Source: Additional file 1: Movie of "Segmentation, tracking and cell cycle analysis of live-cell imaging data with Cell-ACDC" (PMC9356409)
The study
The authors present Cell-ACDC, open-source software for segmenting and tracking cells in live-cell images, correcting errors, and annotating the cell cycle and pedigrees of budding yeast.

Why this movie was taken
It is a screen recording of the software's main window, in Viewer mode, stepping through one fully annotated position. The window title indicates a diploid Htb1-mCitrine (tagged histone) dataset, probably strain KCY050-2, grown in a microfluidic device with flowing glucose medium at 30°C. Left: the image, apparently phase contrast, with cell contours and labels giving cycle stage (G1, or S for S/G2/M) and generation number; "?" means the cell's history is not fully known. In the software's colour code, white text marks cells already present, red newly appeared ones, yellow disappeared ones; here "S-0" labels are also red. Lines appear to link buds to assigned mothers. Right: segmentation masks with cell ID numbers; mask colours only distinguish objects. Messages appear on top. The slider counts 241 frames; time interval and scale are not given.

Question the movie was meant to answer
What do the segmentation, identities, cycle stages and mother-bud assignments look like across a position, and what happens to individual cells over time?

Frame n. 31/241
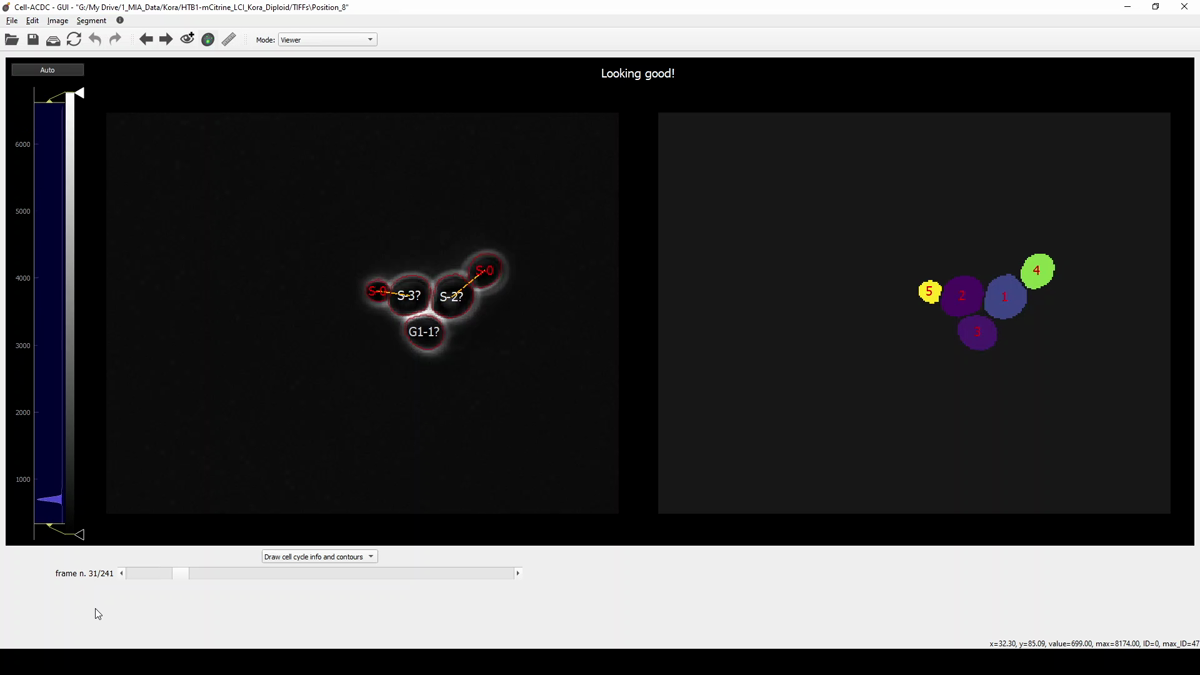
This is a small colony of diploid budding yeast growing in flowing glucose medium. Each cell grows in G1 until, at Start, G1 cyclin–Cdk activity commits it to DNA replication and budding. Polarised secretion then sends most new growth into the bud, which receives a nucleus in mitosis and separates after cytokinesis. In other work, daughters are born smaller and usually spend longer in G1 than their mothers. The movie will test whether these asynchronous cycles and the pedigree can be followed cell by cell.

At frame 31 the colony holds three cells and two attached buds, already out of step. Cell 1 carries a large bud (4), so it is well past Start, whereas cell 2's much smaller bud (5) suggests that it budded more recently. Cell 3 is unbudded and annotated G1. It is somewhat smaller than its neighbours and labelled generation 1, consistent with a first-cycle daughter; because it touches both 1 and 2, its parent is not evident here, and the question marks show that these histories are incomplete. Both buds are generation 0, still counted within their mothers' cycles. The Htb1-mCitrine nuclei are not displayed, so bud size alone cannot separate S, G2 and mitosis.

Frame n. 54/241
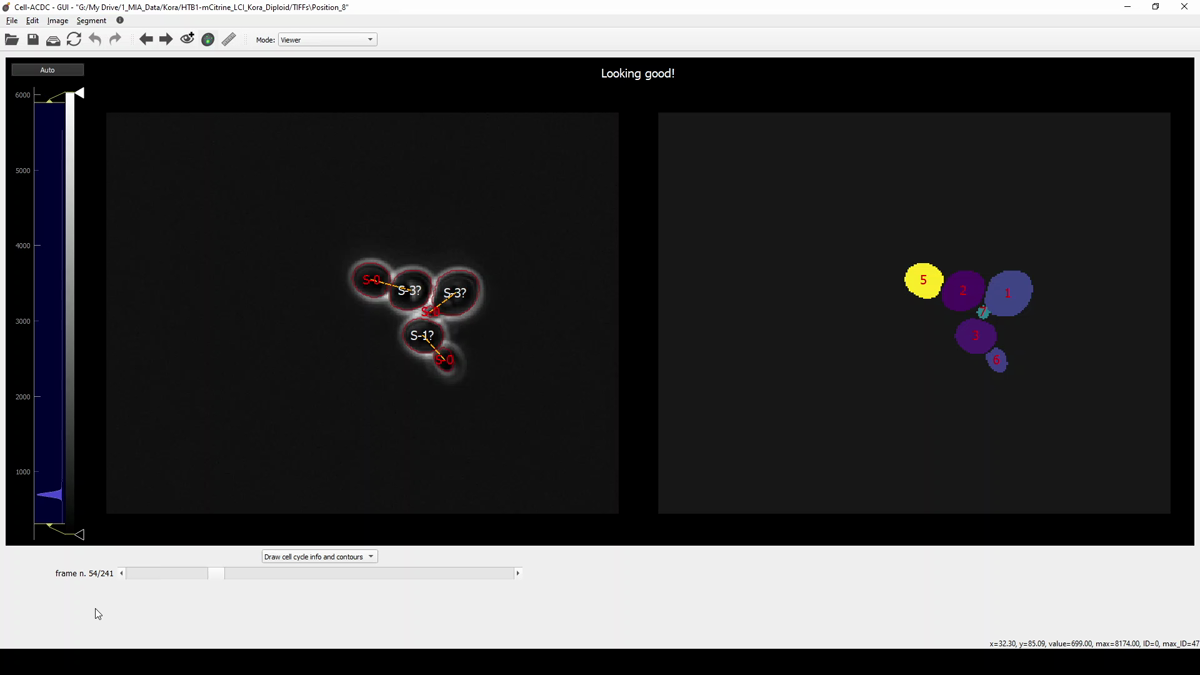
The colony completes one division and starts two new budding cycles. At frame 41, bud 4 becomes a G1 cell in its own right and cell 1 returns to G1 with its generation raised to 3. In the same frame cell 3 is seen to have passed Start, and its bud 6 keeps enlarging. Cell 1 enlarges during a brief G1 of about 11 frames, then buds again (7) at frame 52. Although bud 7 touches three cells, cells 2 and 3 already carry buds, which supports its assignment to cell 1. It emerges roughly opposite the old bud 4 site, consistent with the bipolar budding known in diploids.

Daughter 4 is gone from frame 51. It was last seen in G1, so flow probably carried it off after hydrolases cut the septum, and its G1 cannot be compared with its mother's. Bud 5, whose outline has reached about three-quarters of cell 2's area, is still annotated as attached, so cell 2 is probably nearing division.

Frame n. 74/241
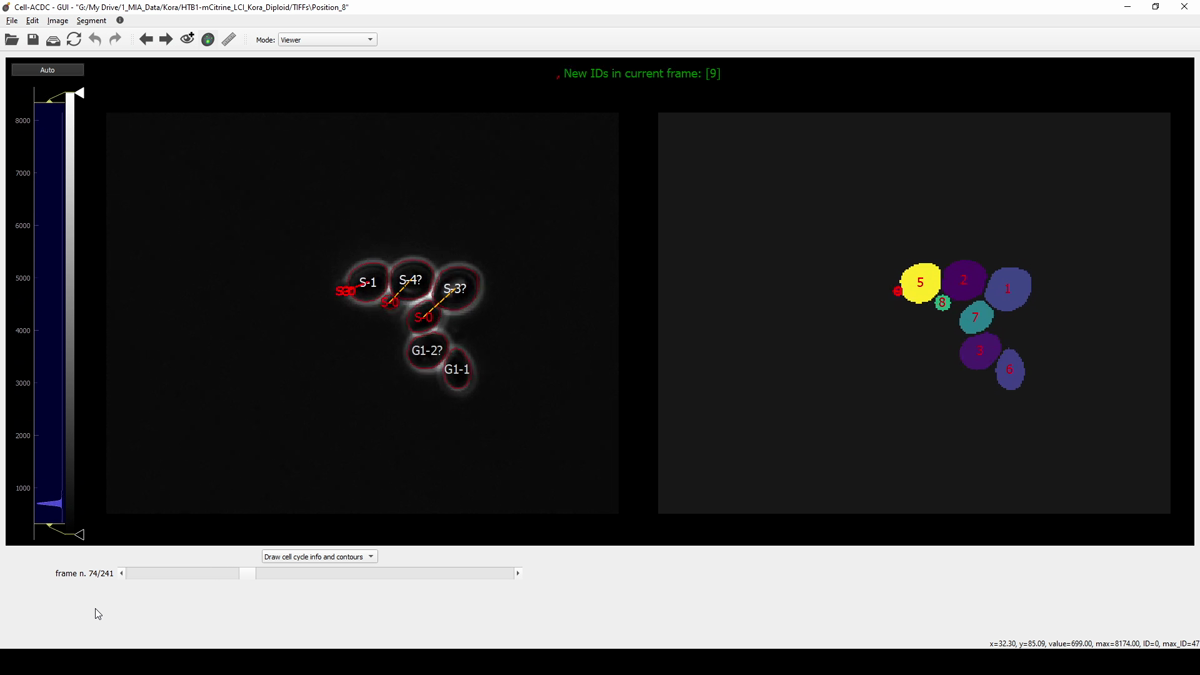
Cells 2 and 3 complete their cycles, and the first fully observed daughter commits to its own. At frame 63, cell 2 and bud 5 are both reassigned to G1, confirming that this pair was nearing division; cell 3 and bud 6 follow at frame 66.

Cell 2 and daughter 5 then bud almost together, with bud 8 appearing at frame 71 and bud 9 at frame 74. Daughter 5 was born with an outline about four-fifths of its mother's area, so it probably needed little G1 growth to reach Start size. How size is sensed is debated: dilution of the Start inhibitor Whi5 is one proposal, but other work finds little role for it and favours rising Cln3 [PMC8592568]. Daughter 6 separated at only about two-thirds of cell 3's area, and both are still in G1.

Bud 9 emerges at the pole of cell 5 facing away from its mother, as expected for a first diploid bud [PMC3577668]. Bud 8 emerges beside the 2–5 junction and is first seen before bud 9; because bud 9 then appears on cell 5, its assignment to cell 2, near the previous bud site, is plausible. Bud 7 keeps enlarging, probably pushing cells 3 and 6 away from the others.

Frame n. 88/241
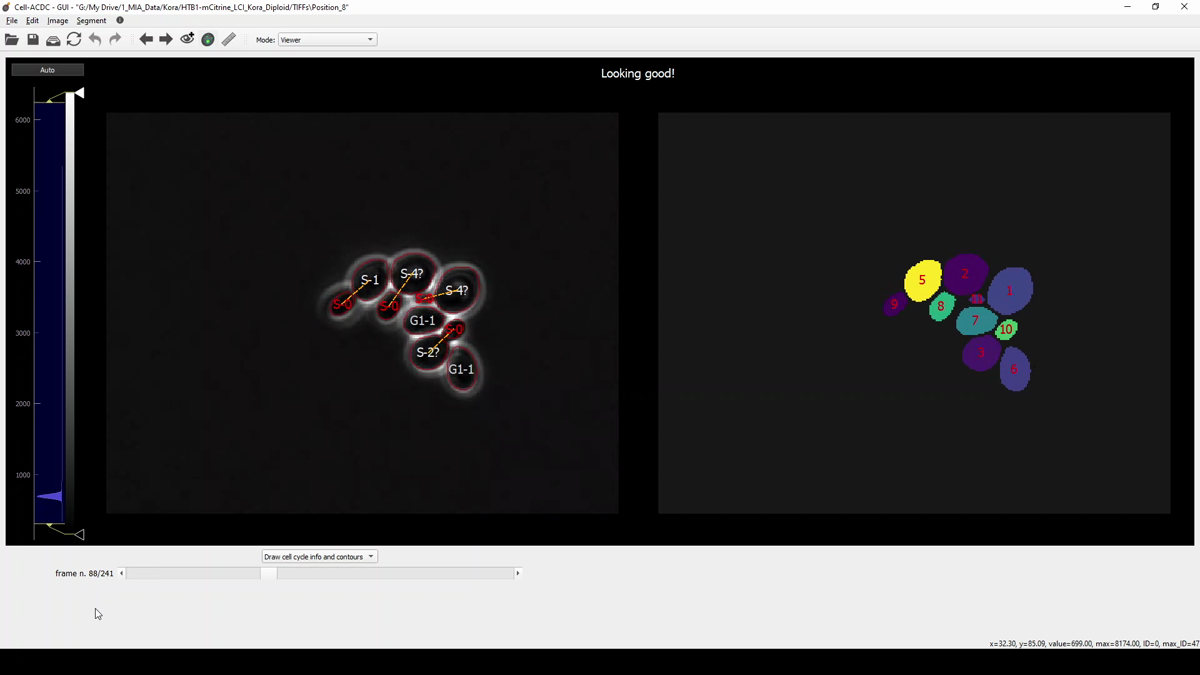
The colony now shows the expected mother–daughter asymmetry: two mothers bud again while their daughters stay in G1. Cell 1 and bud 7 are annotated as divided at frame 75, and cell 1 buds again (11) at frame 83, after a G1 of only about 8 frames. Cell 3 re-buds (10) at frame 77, 11 frames after its division. Its smaller daughter 6 is still unbudded more than 20 frames after separation, and daughter 7 also remains in G1. Such small daughters probably must grow longer before Start; in other work, daughter-specific Ace2 and Ash1 regulate *CLN3* so that daughters need a larger size than mothers [PMC2756959], which may contribute.

Bud 10 emerges beside the 3–6 junction, and bud 11 near cell 1's former junction with 7, consistent with mothers reusing an earlier budding pole. Both new buds also lie against cell 7 by frame 88, so contact alone does not prove parentage. Buds 8 and 9 enlarge steadily, while cell 7 turns, probably pushed by the expanding buds.

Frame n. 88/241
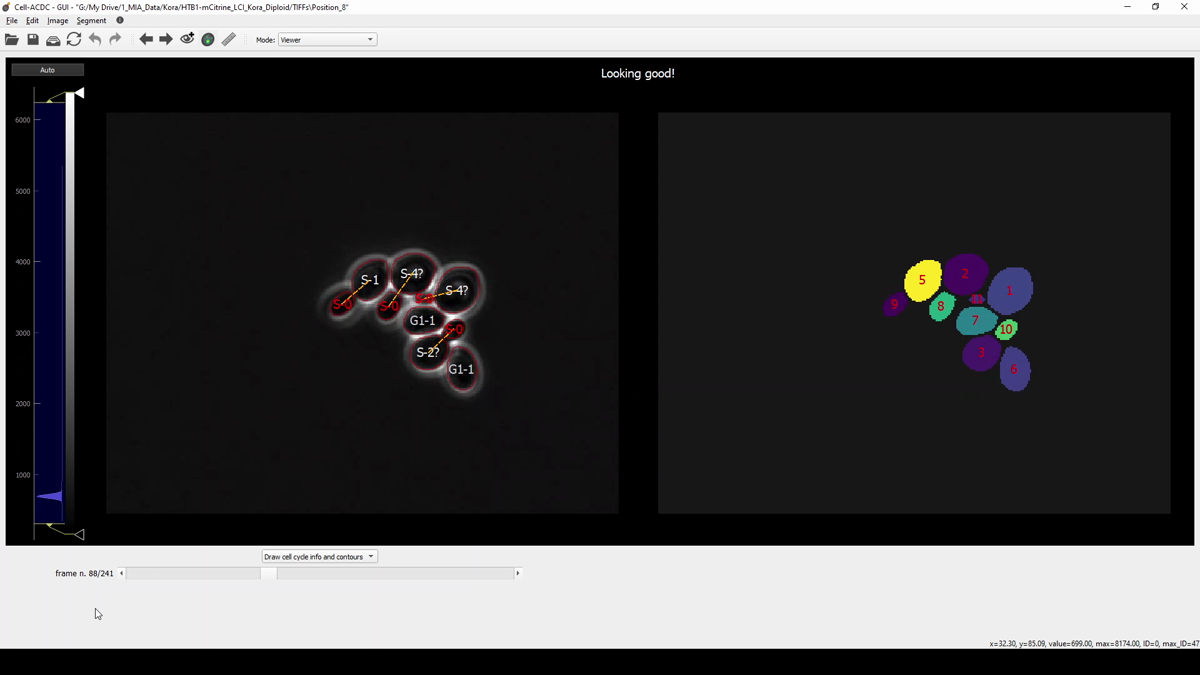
The colony has not advanced: the recording is paused on frame 88, so no biological time passes, and the unchanged sizes and stages do not indicate a growth or cell-cycle arrest.

The held frame shows how asynchronous the colony is. Cells 1, 2, 3 and 5 are all past Start, but their buds record different times since emergence: 8 and 9 are the oldest, 10 is younger, and 11 is still tiny. The only two unbudded cells, 6 and 7, are both first-generation daughters in G1, whereas cell 5, the daughter born nearly mother-sized, is already budded. That pattern fits size-dependent passage through Start, but three daughters are too few to separate the effect of birth size from daughter-specific regulation.

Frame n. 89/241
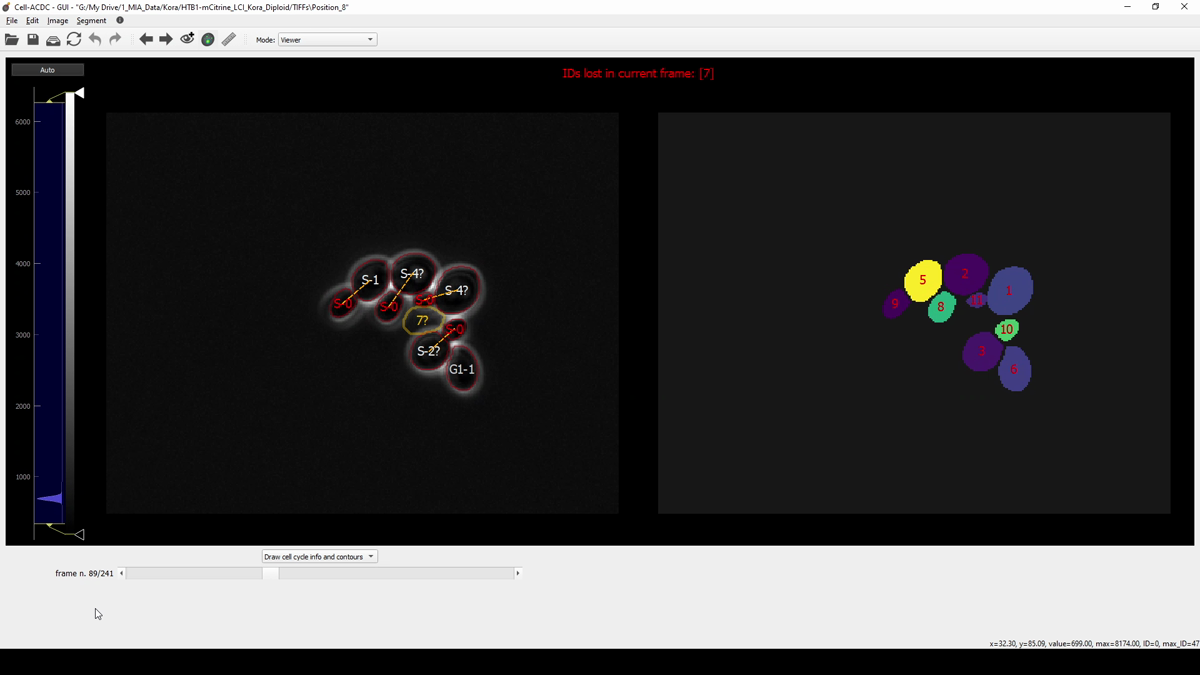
Daughter 7 leaves the colony within one frame, its dark body and bright rim gone from the space now marked only by its old outline. It was unbudded and annotated G1, so hydrolases had probably already cut its septum from cell 1. Its earlier turning fits a loosely held cell, and flow or a shift in focus height probably freed it, as suspected for daughter 4. Lysis is less likely, since no shrunken ghost is left, but the exit itself is not captured.

Buds 10 and 11 stay in place beside cells 3 and 1. This largely removes the ambiguity noted earlier: neither was carried off with cell 7, supporting their assigned mothers. The remaining cells barely move and keep their stages.

Cell 7's G1 therefore lasted at least about 12 frames, but its end is unknown. Losing freshly separated daughters removes G1 cells from the record, which could bias a comparison with mothers.

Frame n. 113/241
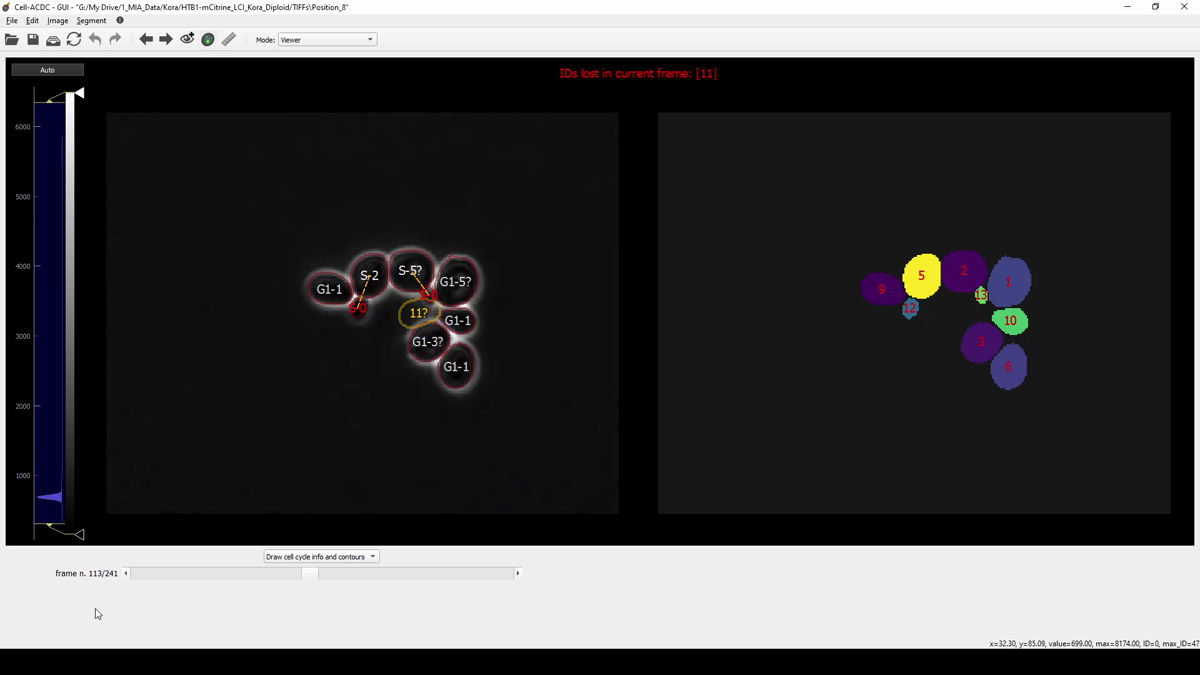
All four budded mothers complete their cycles, with divisions following the order in which they budded. Pair 2–8 enters G1 at frame 98 and 5–9 at 99, then 3–10 at 104 and 1–11 at 106. Their budded phases are similar, 23–27 frames, so most timing variation in these four cycles lies in G1, where Start is controlled. Cell 5 re-buds first (12, frame 105), only 6 frames after division, while daughter 9 stays unbudded.

Bud 13 appears at frame 111 in the 1–2 junction. It is assigned to cell 2 and at first sits flush against cell 2 with a gap to cell 1, which supports the assignment, although cell 1, near its old bud 11 site, is not excluded.

Daughters 8 (frame 106) and 11 (113) disappear within about 8 frames of separation, probably washed away like 4 and 7. Bud 12 stays beside cell 5 after 8 leaves, supporting its assignment.

Daughter 6 is still in G1 more than 45 frames after separation although its outline now rivals cell 3's. Small size alone, as I suggested earlier, no longer explains its delay well; daughter-specific repression or a slow or impaired Start could contribute.

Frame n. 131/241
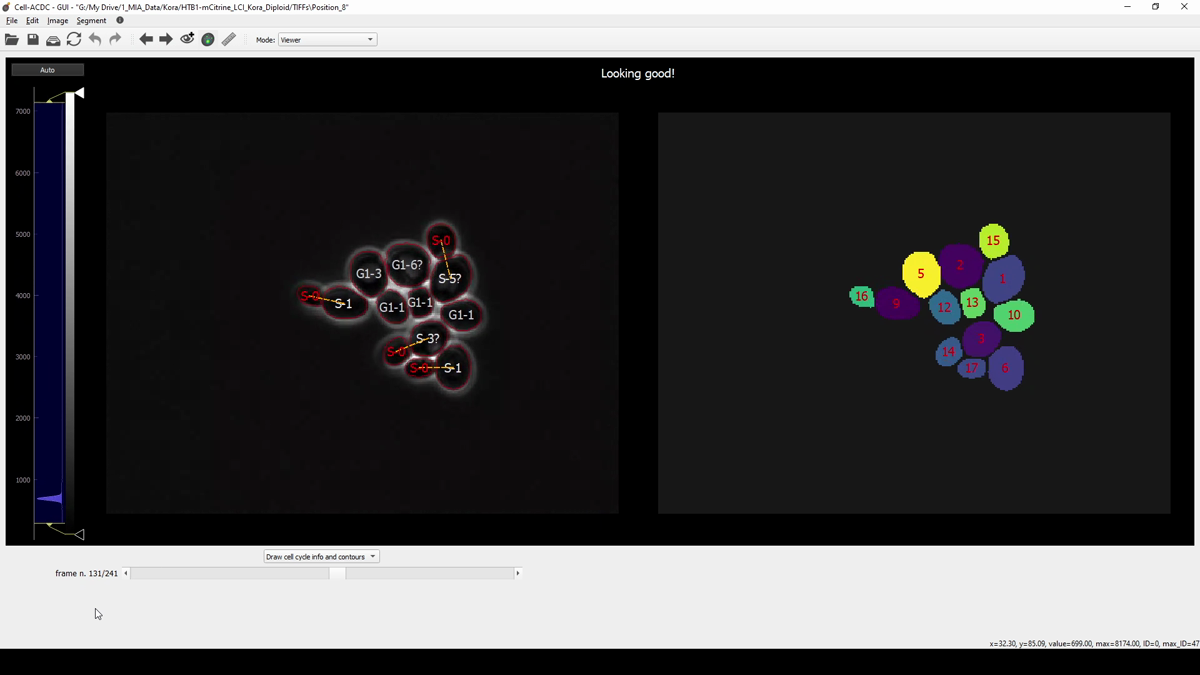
Four cells pass Start while two other pairs divide. Cells 1 and 3 re-bud (15, 14) at frame 114, followed at frame 119 by daughters 9 and 6 (16, 17). Cell 9 needed about 20 frames of G1; cell 6 took about 53, so its Start was delayed rather than permanently blocked. Bud 16 emerges opposite cell 5, at the expected distal pole, whereas 17 lies beside cell 3, near cell 6's probable birth side. Cell 3 already carries 14, which supports assigning 17 to cell 6.

Likewise, bud 15 appears on cell 1 while 13 is still attached, making cell 2 the likelier mother of 13.

Pairs 5–12 and 2–13 are annotated as divided at frames 122 and 126, after only 17 and 15 budded frames. This corrects my suggestion that budded duration varies little. Their small daughters fit less time for bud growth. Wedged between neighbours, 12 and 13 remain in place; daughter 10 grows but stays in G1 after about 27 frames.

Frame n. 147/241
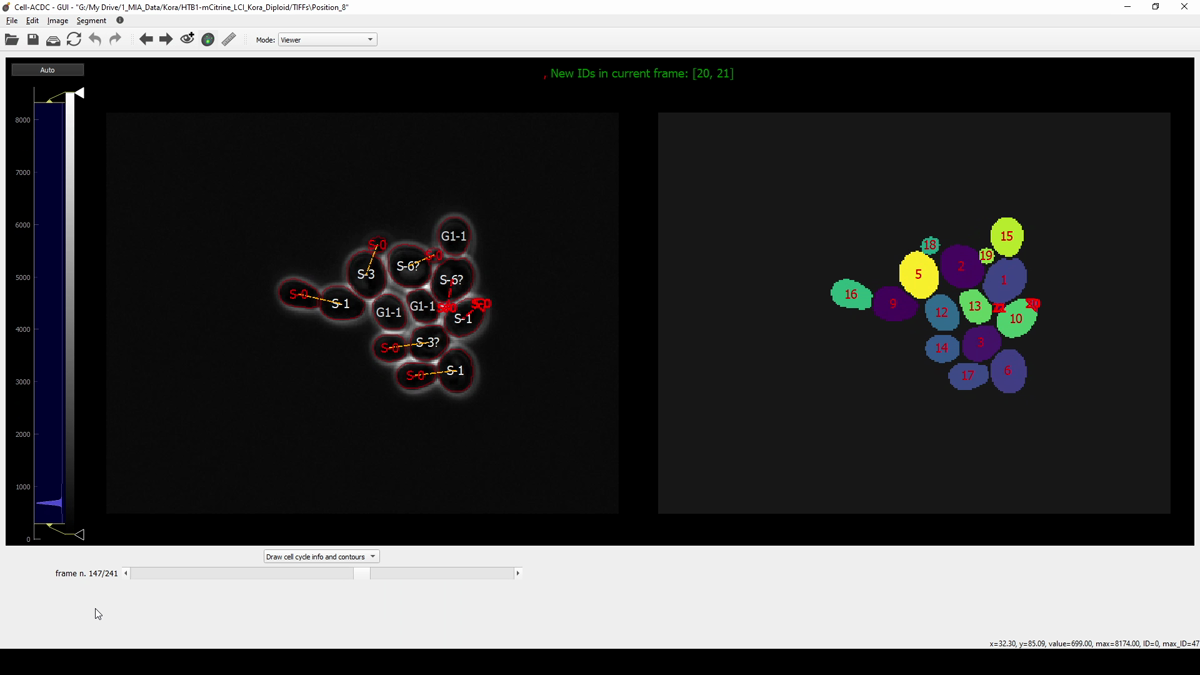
Four more cells pass Start, while pair 1–15 is annotated as divided by about frame 139. Cells 5 and 2 bud together at frame 142 (18, 19), after roughly 20–23 and 14–17 frames of G1. Cell 5 previously needed only 4–8, so even an experienced mother's G1 varies. At frame 147, cell 1 re-buds (21) after about 8–11 frames, whereas first-cycle daughter 10 forms bud 20 only after more than 40. Its delayed but intact Start resembles daughter 6's.

Bud 20 emerges away from mother cell 3, as expected for a first diploid bud; 18 lies beside cell 2, probably near cell 5's birth pole. Buds 19 and 21 sit in multicell junctions, so their assignments to 2 and 1 are less secure.

Buds 14, 16 and 17 enlarge but remain attached. Bud 14 has persisted at least 31 frames, further weakening the idea of a uniform budded phase. Daughters 12, 13 and 15 are still in G1.

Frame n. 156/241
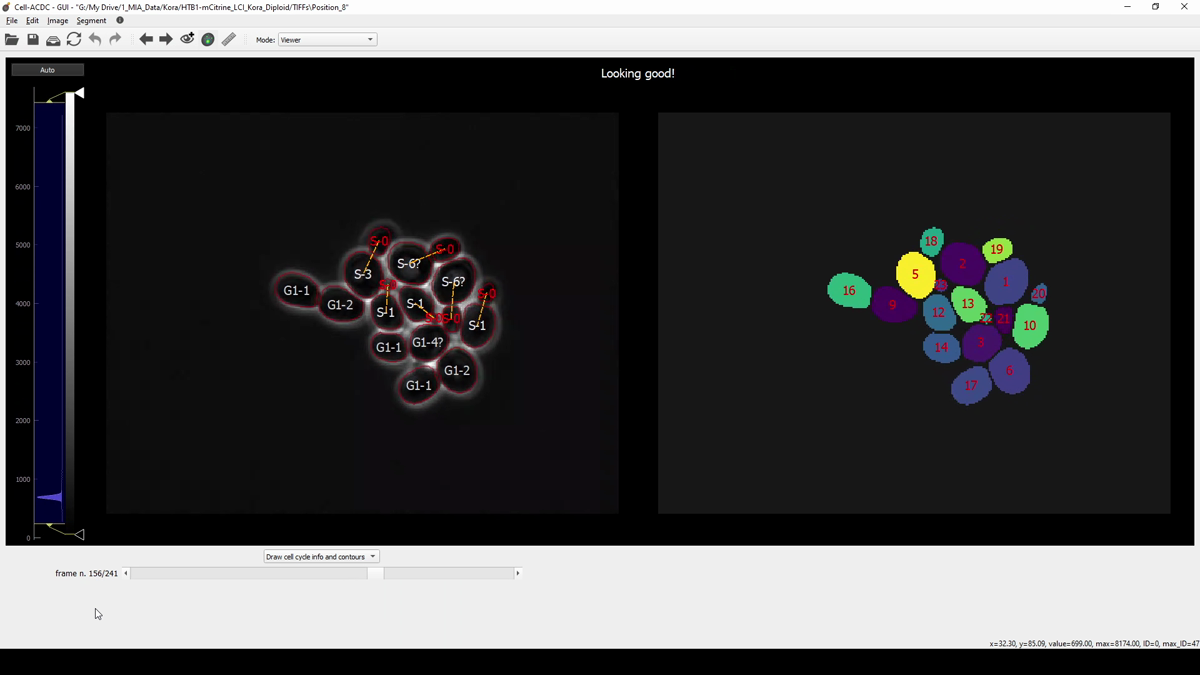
Three budded pairs complete their cycles, and two first-cycle daughters pass Start. Pairs 9–16 and 3–14 are annotated as divided at frame 148, and 6–17 at 150, after 29, 34 and 31 budded frames. The much shorter phases of 5–12 and 2–13 therefore remain the exceptions.

Their small daughters, 12 and 13, bud (23, then 22) at frames 153 and 154, after about 31 and 28 frames of G1, again longer than most mothers need. Bud 22 emerges away from cell 13's mother, at the expected distal pole, but it also touches newly divided cell 3, a possible parent. Bud 23 lies beside cell 5, probably near cell 12's birth site; cells 5 and 2 already carry buds, which favours cell 12.

Daughter 15 vanishes at frame 149, probably washed away like earlier daughters. Bud 19 stays behind beside cells 1 and 2, so it was not growing from 15. Bud 21 expands within the packed colony, probably pushing cell 10 outward and upright.

